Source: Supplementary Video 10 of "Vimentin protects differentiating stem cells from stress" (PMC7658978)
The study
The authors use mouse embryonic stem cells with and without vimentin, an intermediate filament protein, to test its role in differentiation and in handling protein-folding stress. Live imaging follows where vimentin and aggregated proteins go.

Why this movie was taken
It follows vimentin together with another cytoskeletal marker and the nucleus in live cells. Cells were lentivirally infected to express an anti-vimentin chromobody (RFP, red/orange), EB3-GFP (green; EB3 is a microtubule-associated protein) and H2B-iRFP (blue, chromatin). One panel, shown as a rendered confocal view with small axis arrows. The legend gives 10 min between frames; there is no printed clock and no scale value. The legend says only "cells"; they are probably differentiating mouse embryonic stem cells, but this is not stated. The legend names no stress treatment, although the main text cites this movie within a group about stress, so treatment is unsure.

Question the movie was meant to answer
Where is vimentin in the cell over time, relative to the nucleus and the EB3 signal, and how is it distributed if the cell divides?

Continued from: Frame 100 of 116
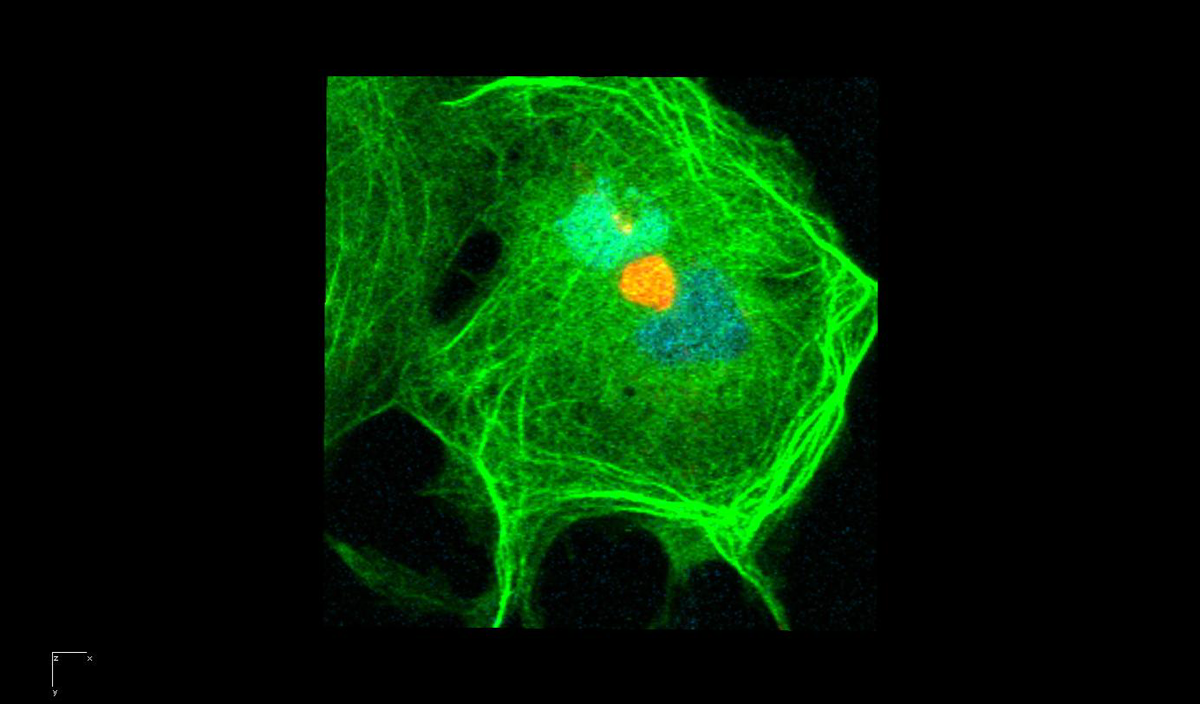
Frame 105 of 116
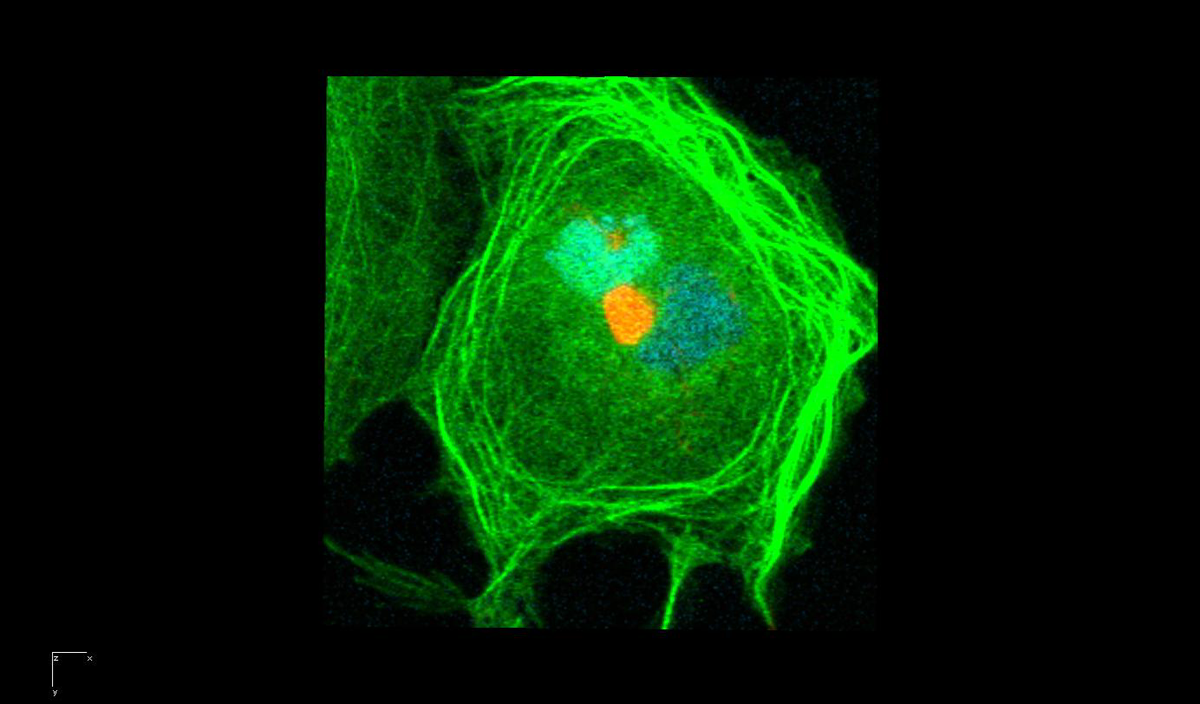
The two sisters now organise their microtubules as a single unit, favouring one binucleate cell over re-adhered daughters. The inner gap disappears within 10 minutes, then fibres fanning toward the left neighbour give way by 20 to 30 minutes to a continuous EB3-lined ring around both nuclei and the vimentin body. Outer bundles thicken mainly in the last 20 minutes. Retrograde actin flow probably sweeps the fibres outward and bends them along the margin, as I proposed for earlier rings. No bundle or boundary separates the nuclei, although the upper one shows stronger EB3-channel signal than the lower, an unexplained difference, and a thin membrane would be invisible.

The vimentin body rotates and slides slightly along the cleft between the nuclei, still touching both. Around the lower nucleus, fine vimentin strands now outline much of the rim and form a loose mesh below it, reaching from the body. This sparse perinuclear network, about 410 minutes after division, shows that vimentin can re-form filaments while the body persists; whether it leaves the body or is newly made is not shown. Inheritance by only one daughter now looks doubtful: a shared cytoplasm would leave the body belonging to both nuclei.

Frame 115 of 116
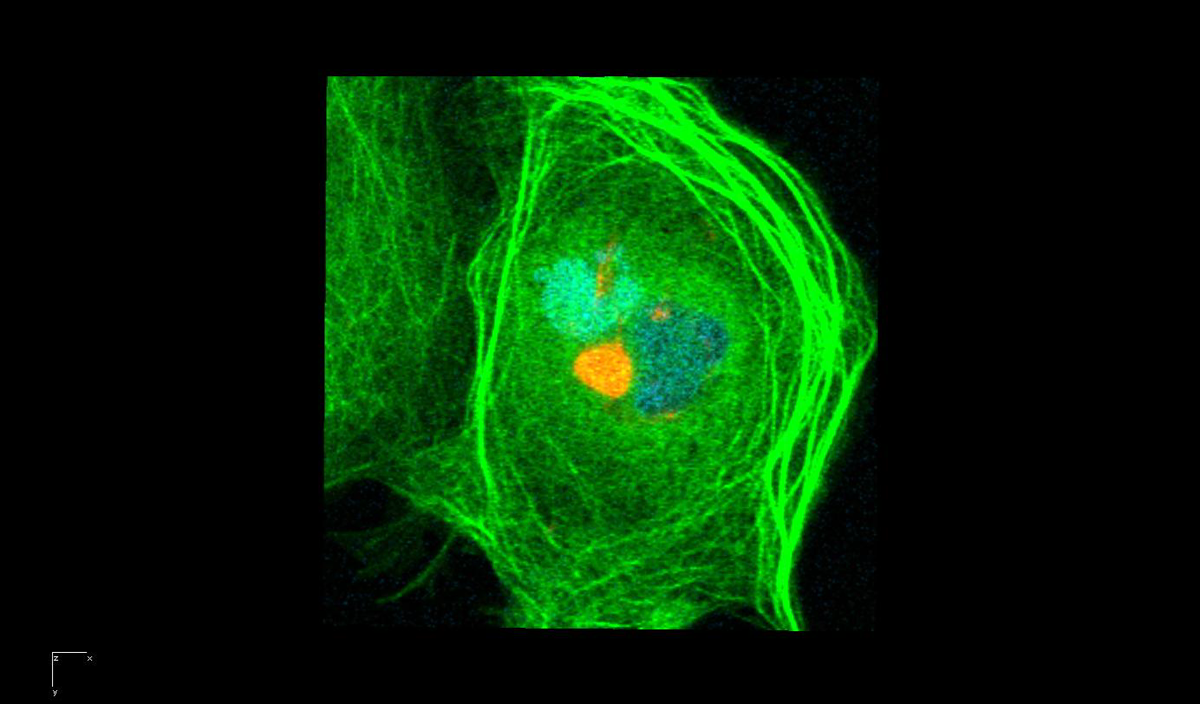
The binucleate-looking cell opens the lower side of its microtubule ring and spreads there. The lower cable stays tight for about 50 minutes while small protrusions appear beyond it. It then frays into crossing fibres by 70 to 80 minutes, as a broad sheet, probably driven by actin, absorbs the tether and fills the gap. The flanking cables persist, so bundling is controlled locally and gives way where the margin advances.

Both nuclei and the vimentin body shift together toward this new territory, mostly in the last 20 to 30 minutes, consistent with one shared cytoplasm, though still no membrane marker shows it.

Vimentin keeps assembling around the nuclei. Strands close into a ring around much of the lower nucleus, the mesh below it draws up against the nuclear edge and thickens, and the deposit in the upper nucleus's cleft lengthens into a strand joining the region of the body. Vimentin outside the body grows about 1.5-fold over 100 minutes. The body itself remains compact about 510 minutes after division, so a perinuclear cage forms around it rather than a network spreading through the cell. A small H2B spot beside the upper nucleus reappears for part of the interval, reviving a micronucleus or nuclear lobe as possibilities.

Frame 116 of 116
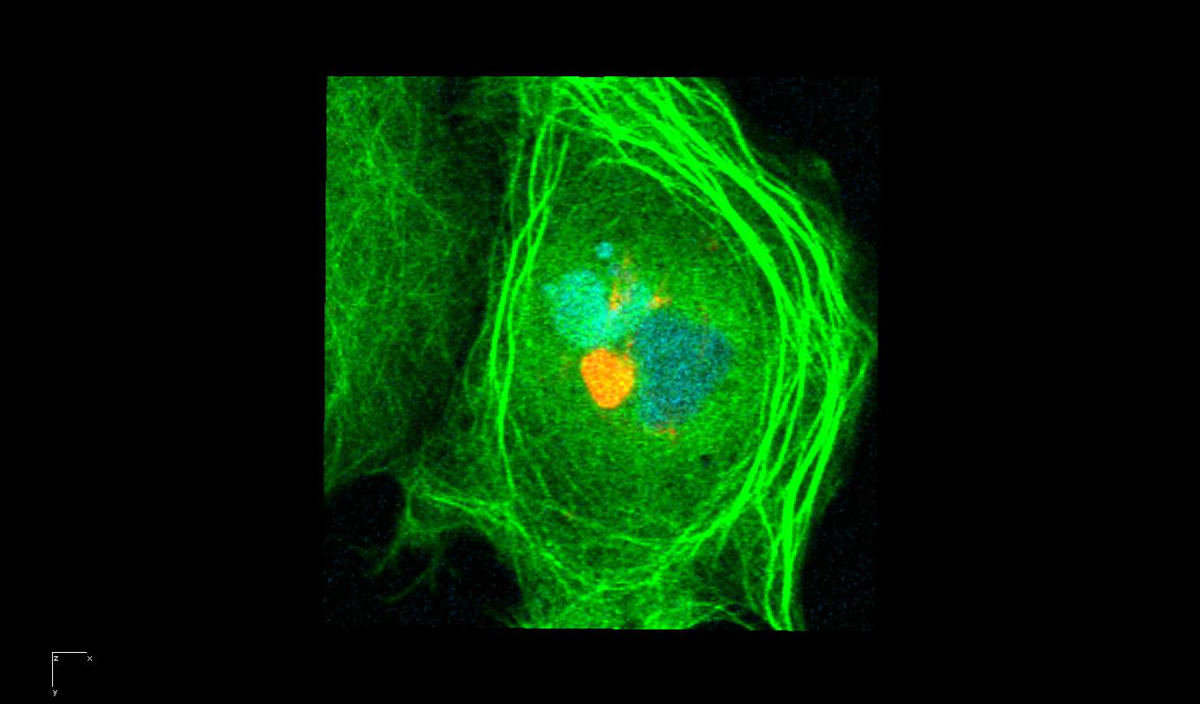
The binucleate-looking cell re-closes its microtubule ring, now set inside the newly spread margin. Within 10 minutes, EB3-lined fibres that crossed the lower sheet become a curved bundle beneath the nuclei, while the left cable splits and moves inward and finer fibres remain beyond it. Retrograde actin flow probably sweeps them into this arc. The opening I described was therefore brief, and bundling can resume behind an advanced edge, though a focal shift may contribute.

A round H2B spot again stands clear of the upper nucleus, strengthening the micronucleus reading; it could descend from the unaligned or lagging chromatin seen in mitosis, but that is a guess.

The main vimentin body turns slightly but stays compact between both nuclei. The strand in the upper nucleus's cleft persists in beaded form, a branched piece lies between the nuclei, and thin strands still outline the lower nucleus. The body thus survived mitosis intact, and about 520 minutes later it is joined by a sparse perinuclear network holding several times more vimentin than lay outside the body just after division. No vimentin network extends toward the cell edge.

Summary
A large cell keeps most detectable vimentin in one compact body beside its nucleus, with a faint haze nearby. For the first 7.5 h, the nucleus rocks around this body without losing contact, while EB3-lined microtubules repeatedly form and lose encircling bundles. At about 7.5 h (frame 46) the cell enters mitosis: the interphase array dissolves, EB3 gathers around patchy chromatin and, over the next 50 min, vimentin strands briefly follow the spindle-like array. The body stays intact, and the haze is squeezed into a tail that later packs into it. A brief plate-like H2B bar forms (frames 60–61), and chromatin separates about 170 min after entry (frame 63), with a probable lagging piece. The body goes to the lower cell body; a faint vimentin strand goes to the upper one. Microtubules regrow along retained attachments and both daughters re-spread. From about 13 h they broaden their contact, and by 17.3 h one microtubule ring encloses both nuclei and the body, suggesting a binucleate cell. From about 14 h a sparse vimentin network grows around the nuclei, while the body persists to 19.2 h.

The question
Before division, vimentin is mainly one juxtanuclear body that indents the nucleus (frames 1–45). EB3-lined microtubules surround this region, but the body does not follow their arrangement; only its strands briefly align with EB3 in mitosis (frames 46–51). At division, partitioning is strongly unequal but not absolute: the collapsed body sits to one side of the chromatin and goes to one cell body, while the other receives a faint strand that becomes a small deposit in a notch of its nucleus (frames 52–91). Later, fine strands outline the lower nucleus and form a mesh beside it (clearest in frames 97–116); vimentin outside the body rises more than tenfold from frame 66 to frame 116. Whether unequal inheritance lasts is unclear, because the daughters probably rejoin or never separate. This is one cell, without membrane, aggregate or centrosome markers, and chromobody clumping is not excluded.

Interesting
The nucleus pivots around the body and reverses before mitosis; afterwards the body also slides along a nearly still nucleus (frames 85–91). They may be physically linked, perhaps with motors moving either one. I am confident of the contact and motion, but not the cause. Faster imaging with dynein, kinesin or LINC-complex disruption would test it.

The division may have failed: mitosis was slow, chromatin lagged, the link between sisters was never seen to break and a micronucleus-like H2B spot appeared. Two body-carrying cells without EB3-GFP in another movie of this study separated their chromatin in 40–50 min, two cells with filamentous vimentin took about 30 min, and cells with aggresomes elsewhere divide normally (PMC1750924). A body alone is therefore a weak explanation; EB3 overexpression or light damage is at least as likely. Vimentin strands threading the chromatin are another candidate, since truncated vimentin coils near chromosomes accompany delayed mitosis and multinucleate cells (PMC6744490). A membrane marker, photobleaching across the cell and comparing cells with and without EB3-GFP would test this.

The body survives mitosis, and filaments reappear around the nuclei only hours after microtubules have regrown. The body may be an aggresome-like store that releases vimentin slowly, or the new strands may be newly made protein or better revealed by more chromobody. The growth is clear; its source is not. Photoconverting the body, aggregate and centrosome markers, and antibody staining would separate these.

